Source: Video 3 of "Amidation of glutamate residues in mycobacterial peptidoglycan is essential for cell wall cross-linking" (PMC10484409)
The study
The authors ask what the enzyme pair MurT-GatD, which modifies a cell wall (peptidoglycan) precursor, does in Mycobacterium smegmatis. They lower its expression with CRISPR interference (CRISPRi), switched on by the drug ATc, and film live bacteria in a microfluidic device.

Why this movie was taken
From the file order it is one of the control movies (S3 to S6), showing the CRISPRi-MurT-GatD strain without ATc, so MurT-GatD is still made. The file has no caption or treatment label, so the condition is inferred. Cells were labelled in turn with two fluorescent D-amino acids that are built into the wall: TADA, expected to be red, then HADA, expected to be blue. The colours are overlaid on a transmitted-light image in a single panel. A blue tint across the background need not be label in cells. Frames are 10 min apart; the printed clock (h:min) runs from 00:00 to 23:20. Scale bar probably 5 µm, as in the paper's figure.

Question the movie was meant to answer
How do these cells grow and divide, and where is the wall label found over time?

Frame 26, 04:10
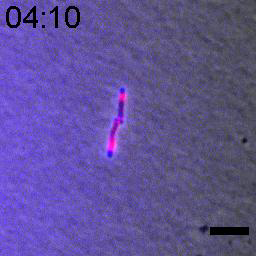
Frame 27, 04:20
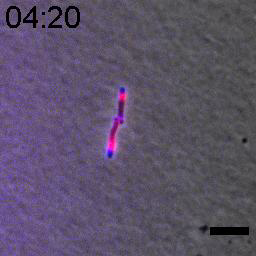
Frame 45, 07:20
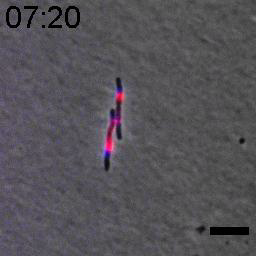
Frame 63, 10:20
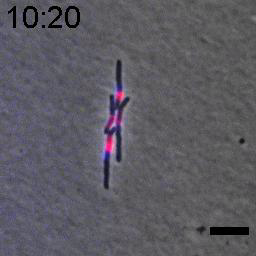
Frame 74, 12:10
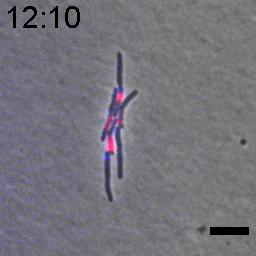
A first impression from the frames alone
A freshly formed pole outgrows its older sister pole with no evident long lag. Frames: between 04:20 and 07:20 the inner pole gains about 2.0 µm and the outer pole about 1.4 µm, and the inner pole stays fastest to 12:10. Established knowledge: old poles usually lead in M. smegmatis, and young poles are reported to grow slowly for about three hours. Inference: a pole's readiness may depend on the division history of its cell as well as its own age. One lineage cannot separate this from variability.

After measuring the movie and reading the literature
A young pole briefly beats a slow older pole
In one daughter bacterium the tip made by the latest division grew more than the older tip for about an hour, apparently because the older tip was itself still slow; whether the young tip had waited normally depends on when its birth is counted, which the movie does not show.

Several tests this finding needs could not be run: cytokinesis is not marked, there is no undyed control, mothers were not followed from birth, and I did not compare the two-phase fits with a single line. The claims are therefore limited to what was seen.

Mycobacteria lengthen at their tips. A tip made by division usually waits before growing at full speed, and the older tip normally leads. The first reader noted a daughter whose newest tip gained more than its older one.

That gain is real but small. From 04:20 to 07:20 the outer tip added 1.37 µm and the inner 1.60-1.94 µm, depending on the tracker. Corrected for label landmarks the excess is 0.1-0.4 µm. It arises at 05:20-06:20 (0.99 vs 0.42 µm/h); then the tips run level until about 08:10. By 08:20 the cell has split, so the lead up to 12:10 compares different cells.

Was there no lag? It depends on when birth is counted. The inner tip speeds up at 5.15 h: 2.7 h after the septum is seen labelled, 2 h after the ends are first offset, but under 1 h after the start of the reader's window. The first two fit the published 2.9±0.8 h. Counted from visible separation, Video_4 shows a short wait and Video_5 none, which speaks against a plain lag reading.

Why did the older tip trail? It was slow itself (0.27 µm/h) until 6.23 h, then matched the inner tip (0.82 vs 0.81). Five of five usable inner tips in three movies fit slow then fast; two more, in Video_6, were untrackable early. But some outer tips also fit an acceleration, so this shape does not prove new-pole take-off.

Does ancestry matter? Where red caps clearly differ, the shorter-capped daughter's inner tip equals or beats its outer tip in 3 of 3 movies, though clearly only in Video_4 over these windows; the longer-capped daughter's outer tip leads in 2 of 2 measured. In Video_6, with nearly equal caps, outer tips lead in both daughters. This leans towards the reader's idea without establishing it, and reviews already say sisters differ by inherited pole. Dye exposure is a further possible cause: one outer tip slowed during the blue pulse, the other did not.

The source paper measures elongation at the old-pole mark and does not compare tips.

Verdict: a genuine, brief reversal in one daughter, with one clear parallel, best read as known variable take-off. Its cause is untested.

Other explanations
Contributors may overlap, so the figures need not sum to one.
1. History-dependent readiness (the first reader's idea), about 0.25. For: where TADA caps clearly differ (main, Video_4, Video_5), the shorter-capped daughter's inner gain is at or above its outer gain in 3 of 3 (1.78 vs 1.74; 2.03 vs 1.21; 2.30 or 2.21 vs 2.11 µm), clearly so only in Video_4 in these windows; the longer-capped daughter's outer leads in 2 of 2 measured (main 1.84 vs 1.34; Video_5 2.42 vs 2.30 or 2.21). Against: Video_6, with nearly equal caps, has outer ahead in both daughters (1.69 and 1.56 vs 1.18 and 1.17). Cap length is only a proxy for pole ancestry.
2. Dye or medium exchange slows outer poles, about 0.3 as contributor. For: main lower outer pole 0.74, then 0.41 in the HADA period, then 0.55 µm/h. Against: the upper outer pole did not drop during HADA (0.37 then 0.36±0.12) but was 0.25 just after. No undyed control.
3. Overlap, sliding and V-snap account for much of the small excess, about 0.3. Choice of tracker alone changes inner gain by 0.34 µm. Against: inner extension past the septal band is plain.
4. Leaky knockdown: not testable, no support.

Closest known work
Nearest: PMC6978421 (opened, passages read; its figures not viewed). Same: slow then fast new poles, variable lag, 10% of M. smegmatis poles taking off early in the cycle, <20% after the next division. Left as new: only a single measured case (a weaker n of 2 with Video_4) where the newest pole leads while the inherited pole is still slow.
PMC5871693 (opened, passages): sisters inheriting old or new pole differ in polar growth; LamA delays new poles. So history dependence is already in print. It also says the M. smegmatis new pole stays slower than the old after licensing, unlike the near-equal 0.81 and 0.82 µm/h here.
PMC3438161 (opened): fast:slow pole ratio 2.386; passage does not give pole age.
PMC9678360 (opened): lamA loss gives more new-pole growth.
PMC5596344 (opened): FDAA mainly at one pole in M. smegmatis.
PMC5506092 (opened): growth rate varies with pole age in glycerol.
Aldridge 2012 and Rego 2017: not opened.

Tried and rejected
The first inner-tip tracker read the sister cell in main frames 26-30 and in Video_6 early frames. The narrowest right-edge columns fail from frame 33; in HADA-background frames the wider ones read 124-130 px with no steady growth, so the early slope is approximate. The main inner tip fitted from frame 30 by the other tracker breaks at 5.32 h with a negative early slope (-0.48), an artefact. Video_5 inner tips could not be assigned to daughters. Windows in a check differ between movies because separation times differ. My earlier statements that the no-lag claim simply 'fails' and that history dependence is 'not supported' were too strong and are withdrawn. ATc+ movies (expected Videos 7-10) were not opened. One guessed paper id was unavailable.

